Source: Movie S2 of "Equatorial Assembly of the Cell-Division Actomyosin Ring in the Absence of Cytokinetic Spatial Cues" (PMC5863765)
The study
The authors enzymatically remove the cell wall of fission yeast (Schizosaccharomyces pombe) to obtain rounded spheroplasts, keep them in osmotically stabilised medium with 2-deoxyglucose to inhibit wall regrowth, and ask what determines where the actomyosin ring for cell division is placed.

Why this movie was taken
It tests spheroplasts lacking two division-site positioning systems at once, using the mid1-18 tea1Δ double mutant (Mid1 is anillin-related; Tea1 is a cell-tip protein). Imaging was at 36°C, which inactivates Mid1-18. Green is LifeAct-EGFP (a proxy for actin filaments); red is mCherry-Atb2 (alpha-tubulin, used to judge cell-cycle stage). Single panel; spinning-disk confocal, maximum-intensity projection of z-planes 0.5 µm apart. The printed clock runs from 0 to 42 min over 43 frames, about 1 min apart. Printed scale bar 5 µm; the spheroplast looks large against it, so the bar may not be reliable.

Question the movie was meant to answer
How does actin organisation change over time in a spheroplast lacking both Mid1 and Tea1 function, where on the spheroplast does any structure form, and how does this relate in time to the tubulin signal?

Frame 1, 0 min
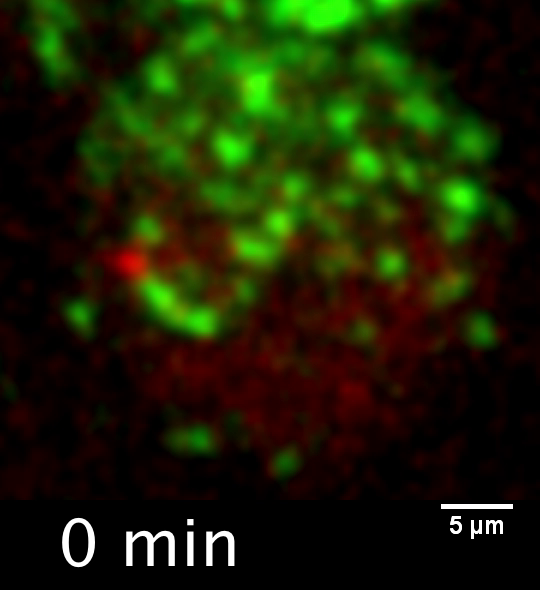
Fission yeast divides with an actomyosin ring, built from formin-nucleated actin filaments and myosin II and anchored beneath the plasma membrane. In walled, rod-shaped cells, Mid1 leaves the nucleus and marks the overlying cortex with ring-precursor nodes, while Tea1, delivered to the tips by microtubules, helps keep rings away from the ends. This spheroplast has lost its wall and its rod shape, lacks Tea1, and carries Mid1-18 inactivated at 36°C. The experiment asks whether actin can still organise into a ring, and where, with neither cue working.

At the start LifeAct reports no ring. Actin sits mostly in scattered puncta, probably Arp2/3-dependent endocytic patches, which are denser over one half of the cell and sparse over the other; the brightest cluster, at the frame edge, may belong to a neighbour. One short curved actin band stands out beside the tubulin focus. It could be an early filament bundle or merely adjacent patches merged by projection.

Tubulin forms one compact bright spot near the side of the cell over a diffuse haze, without the long bundles typical of interphase. This probably is a short, early mitotic spindle, though a longer one seen end-on would look similar; later elongation would decide.

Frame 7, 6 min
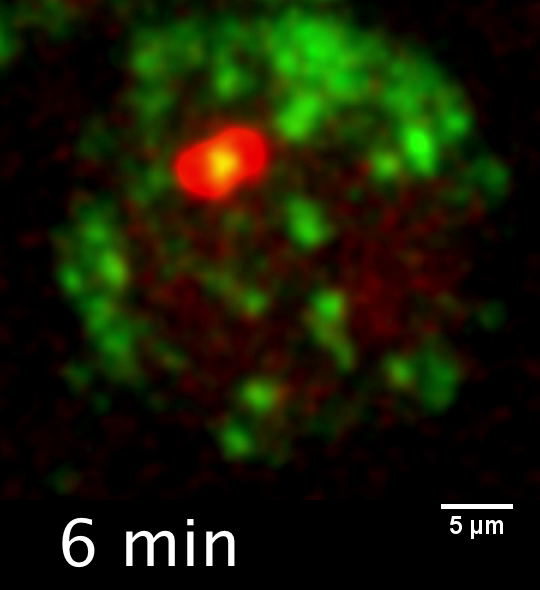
The spheroplast is building a mitotic spindle, while its cortical actin has not yet formed a ring. Tubulin goes from a faint focus to an intense one within about a minute, then becomes a short bar by 2 min, as expected when free tubulin polymerises between separating spindle pole bodies. This supports the early-mitosis reading. The bar's projected length rises and falls as its angle changes, so the spindle is probably tumbling. It also moves inward from the cell side; without long interphase microtubules bracing the nucleus, or a rod shape to align it, such drift is plausible, though the whole cell may also be rolling.

LifeAct puncta shift from a broad scatter to a dense cap on the spindle's side of the cell and a smaller cluster along the flank. The early curved band disappeared within a minute, so it was not a lasting ring precursor. Actin overlying the spindle at 6 min is probably a cortical patch superimposed by projection. In walled wild-type cells at 22°C, a complete ring takes about 20 min after pole separation (PMC10047812). Division should run faster at 36°C, but the absence of a ring about five minutes after the spindle brightened is not yet a failure.

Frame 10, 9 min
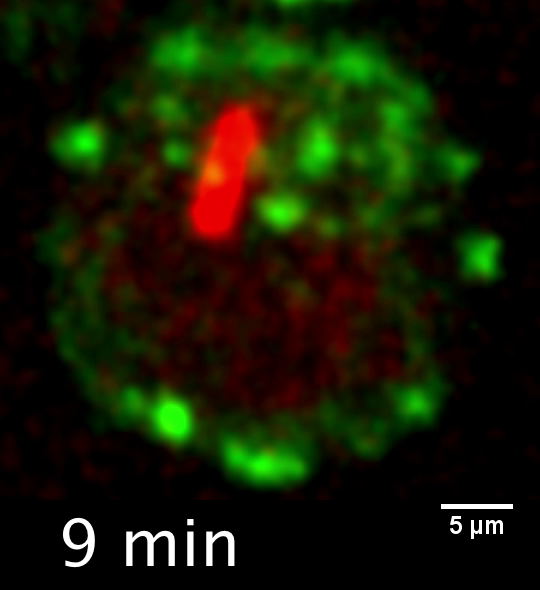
The spindle has grown into a clear bar but has probably not begun its long anaphase extension. Its projected length jumps between 6 and 7 min, shortens at 8 min and partly recovers by 9 min, ending about a third of the cell's width. A brief apparent shortening fits tilt out of the imaging plane better than real disassembly, so the net gain is real growth, extra flattening into the plane, or both. After swinging round by 7 min, the spindle keeps roughly that axis and stays in the actin-rich half, off-centre.

LifeAct still reports no ring. The dense cap beside the spindle thins into separate clusters, while puncta become sparse over the opposite half's face and persist along its edge. That faint curved edge is probably patchy cortex seen side-on, not a filament cable. Positions change within a minute, as expected for short-lived endocytic patches. Actin overlapping the spindle shifts along it from frame to frame, supporting chance superposition rather than spindle-bound actin.

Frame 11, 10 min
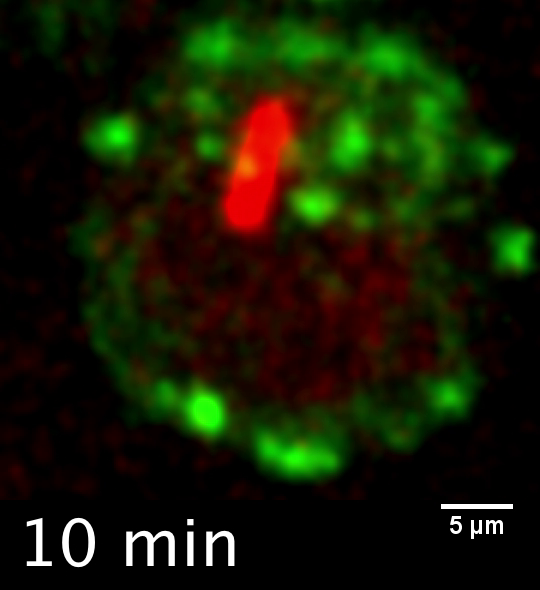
The spheroplast shows no biological change over this minute: the spindle keeps its length, tilt and off-centre place in the actin-rich half, and LifeAct still reports no ring. Every actin patch keeps its shape, brightness and position relative to its neighbours while the whole cell shifts sideways. Even the faint, grainy tubulin haze is preserved, so this is probably the 9 min image repeated with a shift, not a fresh time point.

That matters for the reading. Endocytic actin patches in fission yeast typically last well under a minute, and they rearranged between earlier frames here, so a perfectly unchanged set should not be taken as actin becoming stable. Likewise, the actin spot that stays at the same point on the spindle is not evidence of attachment, and the constant bar length cannot be used to argue for a metaphase pause.

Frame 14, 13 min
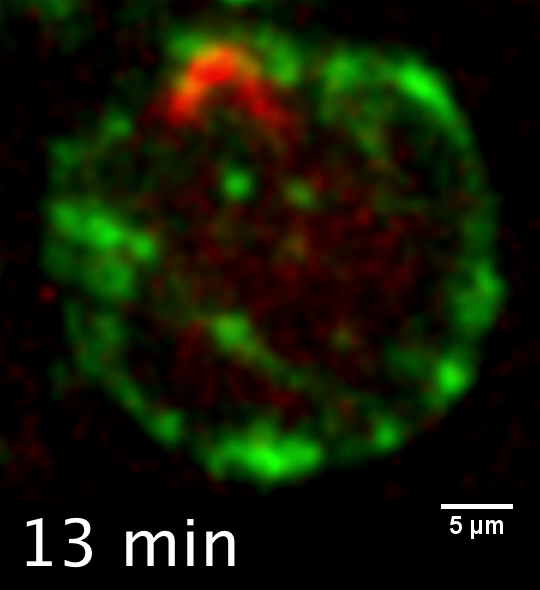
The spindle lengthens like an anaphase B spindle, in which antiparallel microtubules slide apart. From about a third of the cell's width, it becomes longer and thinner by 11 min, then bows and reaches over half the width by 12 min. The bend suggests it is buckling against the nuclear envelope or cortex, or following the cell's curvature.

By 13 min tubulin is a shorter, dimmer bent structure against the cortex. Spindle disassembly could explain this, but so could rolling, or a strongly bent spindle partly outside the imaged planes; simple end-on tilt should brighten it in projection.

Actin is becoming more filamentous. Patches rearrange again, while at 13 min LifeAct reports a bright arc along the cortex of the half that was actin-rich, and a thin oblique strand across the opposite half, far from the tubulin. These may be formin-built bundles, perhaps ring precursors, or cables and aligned patches. No closed ring is visible, so persistence must decide.

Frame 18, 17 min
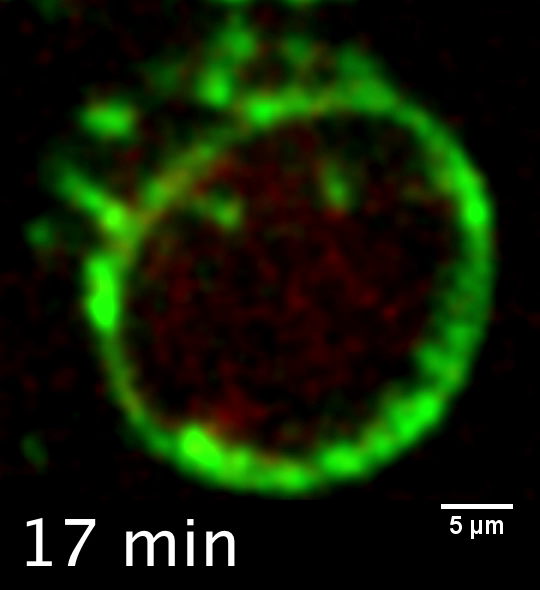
The spheroplast has gathered its cortical actin into a large, apparently closed ring, so with Mid1 inactivated and Tea1 absent filaments can still be bundled. An arc spans the spindle's side of the cell by 15 min, sharpens at 16 min and joins the bright opposite margin by 17 min. That is about 16 min after the spindle focus brightened and some six minutes after the spindle began its long extension. Formin-built filaments gathered by myosin II are the probable mechanism. Patches and a short strand lie outside this arc, so there it is not merely the cell outline; elsewhere ring and cell edge coincide. The ring's long axis spans about nine-tenths of the cell's width and its short axis is some 13% less, as expected for a near-equatorial ring seen moderately tilted from face-on.

Tubulin at 14 to 15 min is a long, thin curve hugging the cortex, so the spindle had not collapsed at 13 min. It dims at 16 min and by 17 min only faint traces lie along the ring, suggesting late anaphase and disassembly, though focus or bleaching may contribute. The oblique actin strand of 13 min vanished within a minute, so it was probably not a stable precursor.

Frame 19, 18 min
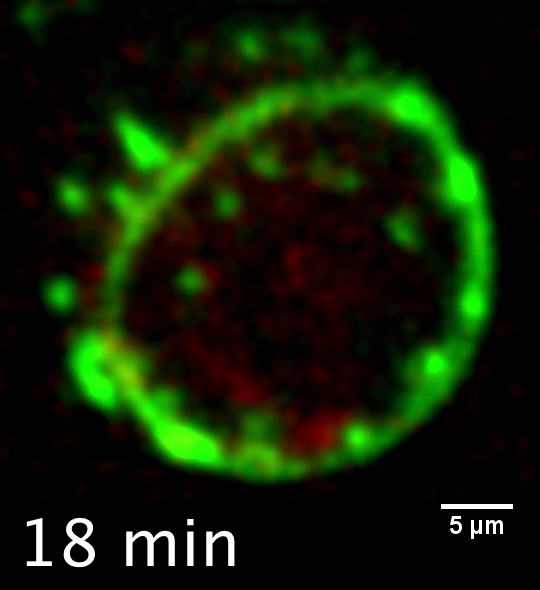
The actin ring persists and is tightening laterally into a cleaner cable, so it is a lasting structure, unlike the earlier transient strands. Along the margin opposite the spindle's former side, LifeAct changes from a broad, patchy band to a narrower line with a few bright nodules, while the arc across the spindle's side becomes smoother and more continuous. Myosin II and crosslinkers pulling filaments together would probably do this, although rotation that brings the ring closer to face-on would also narrow it. The ring's diameter falls by only about 2%, so it is compacting more than constricting.

Bright clumps remain on or beside the ring. One now sits just outside it as a hook, perhaps clustered patches or a loose bundle. Puncta inside and outside the ring rearrange within the minute, as expected for endocytic patches on the surrounding cortex.

No spindle bar is visible. Tubulin instead lines roughly half of the ring, faintly along the spindle's former side and as brighter patches round to the opposite margin, while the rest of the equally bright actin cable has almost none. This could be spindle remnants or new post-mitotic microtubules growing at the ring.

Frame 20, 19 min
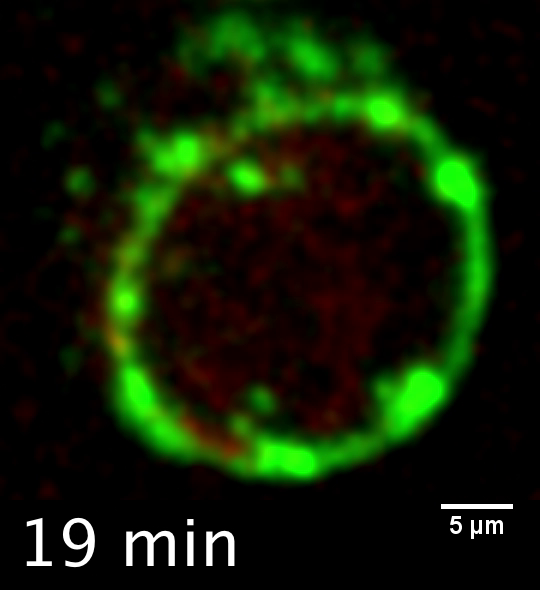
The ring persists as a continuous circuit, but its actin is unevenly distributed, with bright clumps joined by thinner cable. The smoothing seen at 18 min along the spindle's former side has partly reversed: LifeAct there is now broken and patchy, so compaction is not steady around the ring. The hook outside the ring is gone, and an elongated bright segment lies on the ring nearby. The hook may have been a loose bundle drawn in by myosin II, but patch turnover or a change in tilt could look the same.

Actin puncta are brighter on the cortex just beyond that arc, probably endocytic patches; they show that membrane extends outside the ring on this side. Diameter changes by about 2%, too little on its own to call constriction.

Tubulin again lies along the same half of the ring, now as two streaks, one overlapping the cable and one just inside it. In walled cells, post-anaphase microtubules polymerise along the inside of the actin ring (PMC10047812). Two successive minutes of ring-aligned tubulin fit that better than a random spindle remnant, but do not yet settle it.

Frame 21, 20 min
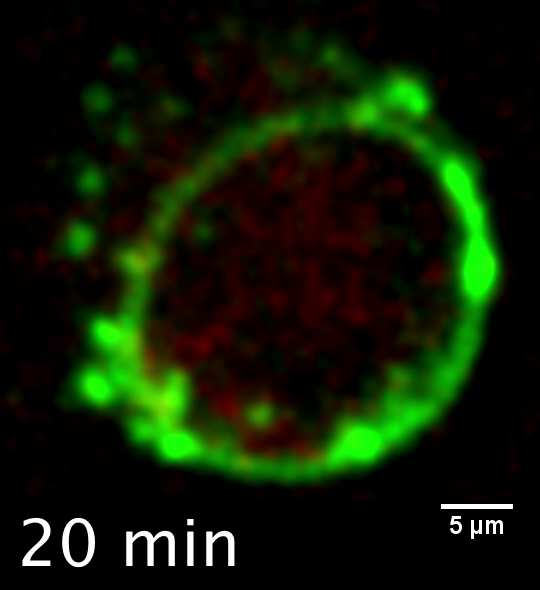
The ring survives another minute, and its cable is clearest where overlying actin has cleared. Along the spindle's former side, the bright clumps of 19 min are gone, leaving a thin, dim but continuous arc. Much of the patchiness I read as reversed compaction was therefore probably endocytic patches lying over an intact cable.

Ring actin remains uneven. The opposite margin carries most of the LifeAct signal, with two bright nodules joined by thick cable that may be merging under myosin II pulling, although one-minute sampling cannot track individual clumps. Elsewhere, bright puncta gather on both sides of one stretch of ring. In walled cells, patches concentrate at the division site late in mitosis, so this could be the same recruitment or just turnover.

Puncta beyond the thin arc still mark cortex outside the ring. The arc sits slightly further inward: mean diameter is down about 3% this minute and 6% since 17 min, small steps all in the same direction. Tubulin has lost its sharp streaks but remains as faint, branched patches along the same half of the ring. It is rearranging there rather than leaving.

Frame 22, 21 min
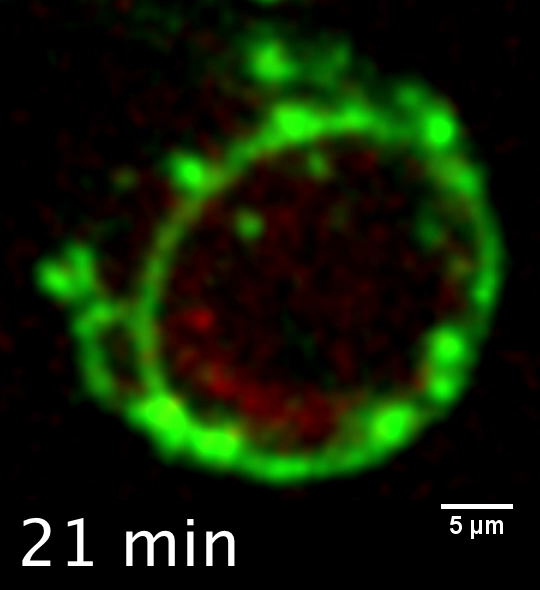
The ring persists as one continuous cable, while the actin around it keeps reorganising. Where patches have cleared from the arc on the spindle's former side, LifeAct shows a smooth, narrow band, supporting an intact cable beneath shifting patches. Just outside it, actin now forms a side loop: a strand leaves the ring at a bright clump, curves outward, and connects back by a faint bridge. It could be a bundle not yet drawn in by myosin II, or patches aligned along the cell edge; like the hook at 18 min, it may be transient.

The two bright nodules on the opposite margin have given way to more even cable with separate puncta nearby, so my suggestion that they were merging is not supported. The ring has begun to shrink slowly: mean diameter is down about 9% since 17 min. Its long axis has shortened as well as its short one, which tilt of a circular ring would not do.

Tubulin gathers in a faint, broken curved band just inside the ring, on the side it has lined since 18 min. It changes shape each minute but keeps to the ring, as dynamic post-anaphase microtubules would.

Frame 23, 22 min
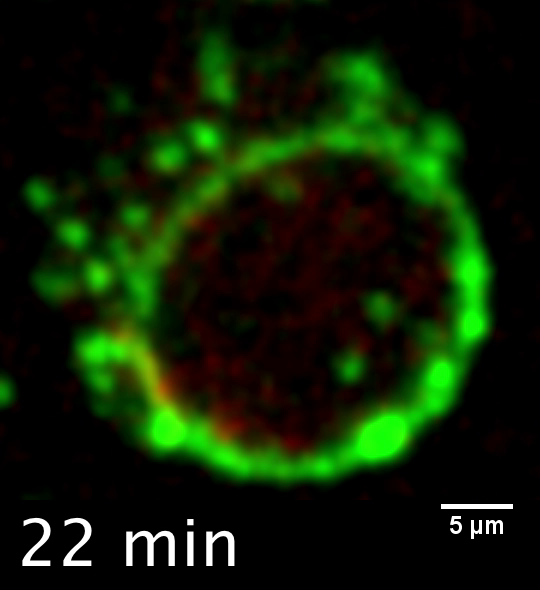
The ring persists and keeps shrinking slowly, while the cortex outside it fills with new actin puncta. Beyond the arc on the spindle's former side, LifeAct now reports many separate spots where there were few at 21 min, probably endocytic patches. In walled cells patches gather at the division site late in mitosis, but this scatter is too broad to show recruitment to the ring itself. The side loop is breaking up: its outer strand has faded into spots and only a bright clump stays linked to the ring, so it was short-lived or largely aligned patches.

The ring has a slight kink beside that clump, and actin has gathered into a larger nodule elsewhere on the cable. Its mean diameter is about 3% less than a minute ago and about a tenth less than at 17 min. Both axes have shortened in proportion, so constriction, or sliding to a narrower part of the cell, fits better than tilt.

Tubulin's broad band has shrunk to a narrow bright streak overlapping the ring beside the former loop, with fainter signal along the neighbouring arc. Microtubules are probably following the ring there, rearranging from minute to minute.

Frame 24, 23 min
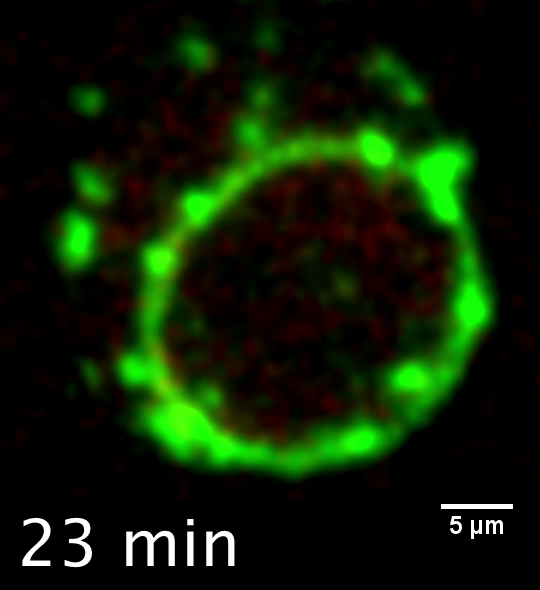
The ring is under enough tension, or is being remodelled fast enough, to straighten its own defects. The frayed, kinked stretch next to the former side loop is now a smooth, continuous cable along the spindle's former side. The loop's outer clump is gone, and a thick bright mass now lies on the ring nearby. Myosin II may have pulled the loose bundle in, but one-minute sampling cannot exclude patch turnover.

LifeAct also reports several compact nodules spaced along the cable, including two on an arc that was dim at 22 min. They could be actomyosin clumps or endocytic patches gathering at the ring. The scattered puncta beyond that arc are fewer, which would fit recruitment, though their identities cannot be traced.

The ring's mean diameter drops by about 5% this minute, to some 16% below its 17 min size, in both axes. Continued shrinkage is therefore clearer than any change of tilt. Tubulin's bright streak has dimmed, but weaker signal now traces a longer arc of the ring, up the spindle's former side. This supports post-mitotic microtubules running along the cable.

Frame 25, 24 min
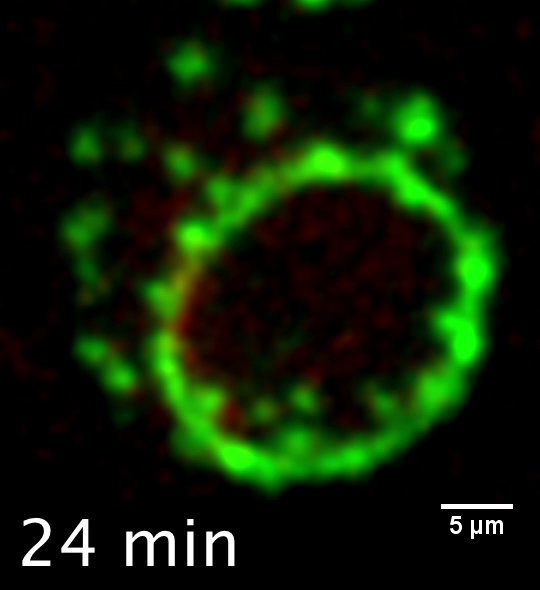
The ring remains closed and keeps shrinking, while its bulkiest actin accumulations are remodelled within a minute. The large clump that made one corner bulge outward at 23 min is gone, leaving a smoother, rounder cable with a separate bright punctum outside it. The mass near the former side loop has also thinned. Myosin II tension could draw cable inward and leave loose actin behind, but turnover of overlying patches fits equally, so the suggestion at 23 min of a bundle being pulled in is weakened.

LifeAct puncta, probably endocytic patches, now appear inside the ring along the margin opposite the spindle's former side, and others persist outside the arc. Cortex is thus being remodelled on both sides of the ring.

The ring's width and height both fall by about 4%, so slow constriction is the simpler reading, though sliding along the curved membrane would also shrink it.

Tubulin forms a long streak along the inner edge of the cable on the spindle's former side. Individual streaks last about a minute, but tubulin has lined this part of the ring since 18 min. In walled cells the ring-associated post-anaphase microtubules also reorganise on a minute timescale (PMC10047812), so this is probably such an array.

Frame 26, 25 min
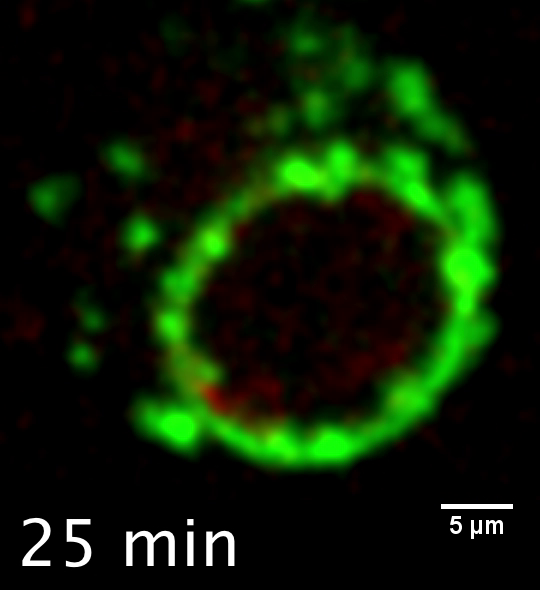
The closed ring is constricting steadily. Its mean diameter falls by about 6% this minute, in both axes, and is now roughly three-quarters of its 17 min value. Tilt alone cannot explain a shrinking long axis. In spheroplasts rings can also slide along the membrane, which would shrink them on a curved surface. The cable draws away mostly from the cortex on the spindle's former side and stays close to the cell edge on the opposite margin, so the ring's position is becoming lopsided.

Cortical actin is more clearly separate from the cable. A bright clump with a short outward tail abuts the ring from outside, and another strand lies beyond it on one side. These may be bundles or patches left on the cell edge as the ring moves in. The puncta inside the ring at 24 min are gone, as expected for brief endocytic patches. The cable is now beaded along the spindle's former side.

Tubulin's long streak of 24 min has shortened, but a bright patch just inside the ring and weaker signal around much of the cable remain, probably the same post-mitotic microtubules rearranged.

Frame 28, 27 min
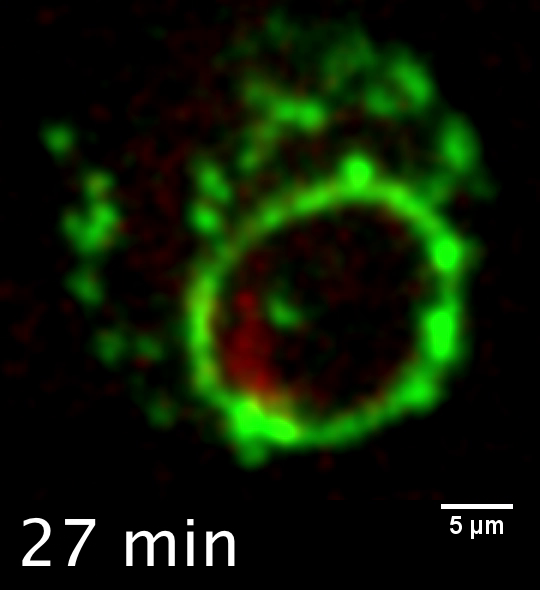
The ring is now constricting more quickly. Its mean diameter falls by about 5% to 26 min and a further 8% by 27 min, in both directions, which tilt alone would not produce. Scattered LifeAct puncta beyond the arc stay near the cell edge while the cable draws away from them, so the ring is moving relative to the cortex. Myosin II tension is the probable driver, but without a wall to hold it the ring may also be sliding toward one end of the cell rather than pinching it.

That arc is dim and patchy at 26 min, then forms a smooth, continuous cable at 27 min, again hinting at overlying patches or uneven capture by the imaged planes, not rupture. The clump outside the ring becomes a stalk, then a bright mass on the cable, consistent with a loose bundle being pulled in.

Tubulin has stayed along the same inner side for three minutes and grown, and fainter signal follows much of the rest of the cable, making post-mitotic microtubules at the ring more likely.

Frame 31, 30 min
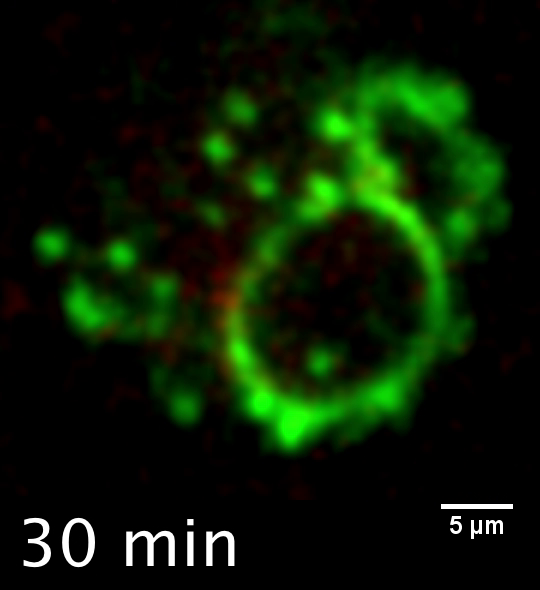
The ring is clearly constricting. Its diameter falls by roughly 15% in three minutes, by similar amounts in both directions, with the smallest step before 28 min and larger ones after it. Myosin II sliding actin filaments is the probable cause.

LifeAct puncta on the far cortex stay near the cell edge, and by 30 min more actin lies outside the cable on the nearer flank too, so the ring is shrinking away from cortex on several sides. In this nearly face-on view, an ingrowing furrow and a ring sliding toward one end of the cell look alike, and LifeAct does not show the membrane.

Large nodules on the cable change each minute without the ring breaking. A new side loop appears at 30 min, either loose bundle or aligned patches.

Tubulin keeps to the shrinking ring while changing shape: a thin arc along its near half at 28 min, a bright thick streak just inside it at 29 min, and separate segments on two sides at 30 min. An array that moves inward with the cable and reorganises within a minute fits dynamic post-mitotic microtubules attached to the ring.

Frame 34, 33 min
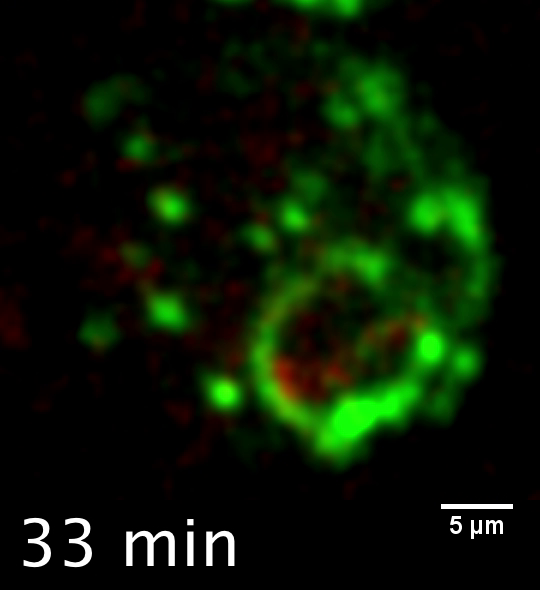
The ring keeps constricting: its diameter falls by roughly another fifth in three minutes, in both directions but unevenly, with little change between 31 and 32 min. Closure is lopsided. The margin opposite the spindle's former side stays near the cell edge, while the arc facing the broad field of LifeAct puncta draws away from it. That favours a ring sliding along unwalled membrane toward one side of the cell, though a tilted, evenly closing ring could look similar.

Actin lining the cell edge beyond the ring has persisted since 30 min, so the "side loop" was probably cortical actin exposed as the ring retreated, not a loose bundle. Ring actin gathers into a thick mass on the near margin, while one stretch becomes too faint by 33 min to confirm closure; earlier faint stretches recovered.

Tubulin stays just inside the ring from 31 to 33 min, then spreads inward as patches and a short strand, again favouring post-mitotic microtubules.

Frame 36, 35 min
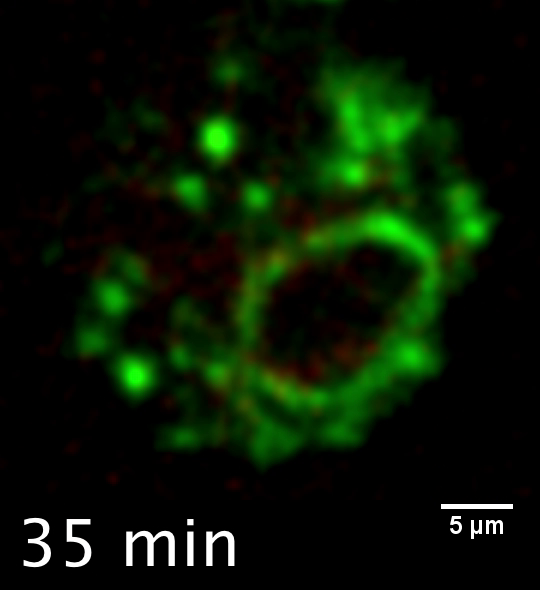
The ring is intact but shows no clear net constriction over these two minutes. The far stretch too faint to confirm at 33 min stays patchy at 34 min, then forms a continuous cable by 35 min, so the ring had probably not ruptured. Its outline changes from nearly round to an oblique oval of roughly the same enclosed area. Uneven tension or uneven drag from the membrane could distort it, as could tilt or cell rolling, so a real pause is not certain.

LifeAct's thick mass on the near margin condenses into a compact ball at 34 min and is gone by 35 min, leaving thinner, more even cable. Actin may have disassembled or spread along the ring, or a clump overlying it may have been lost. Cortical actin now lies outside part of that margin too, weakening my 33 min case for one-sided sliding.

Tubulin's inward strand is lost and the signal is dimmer, but what remains still follows the cable, mainly along its near inner edge. The post-mitotic microtubules are therefore probably reduced or rearranged, not gone.

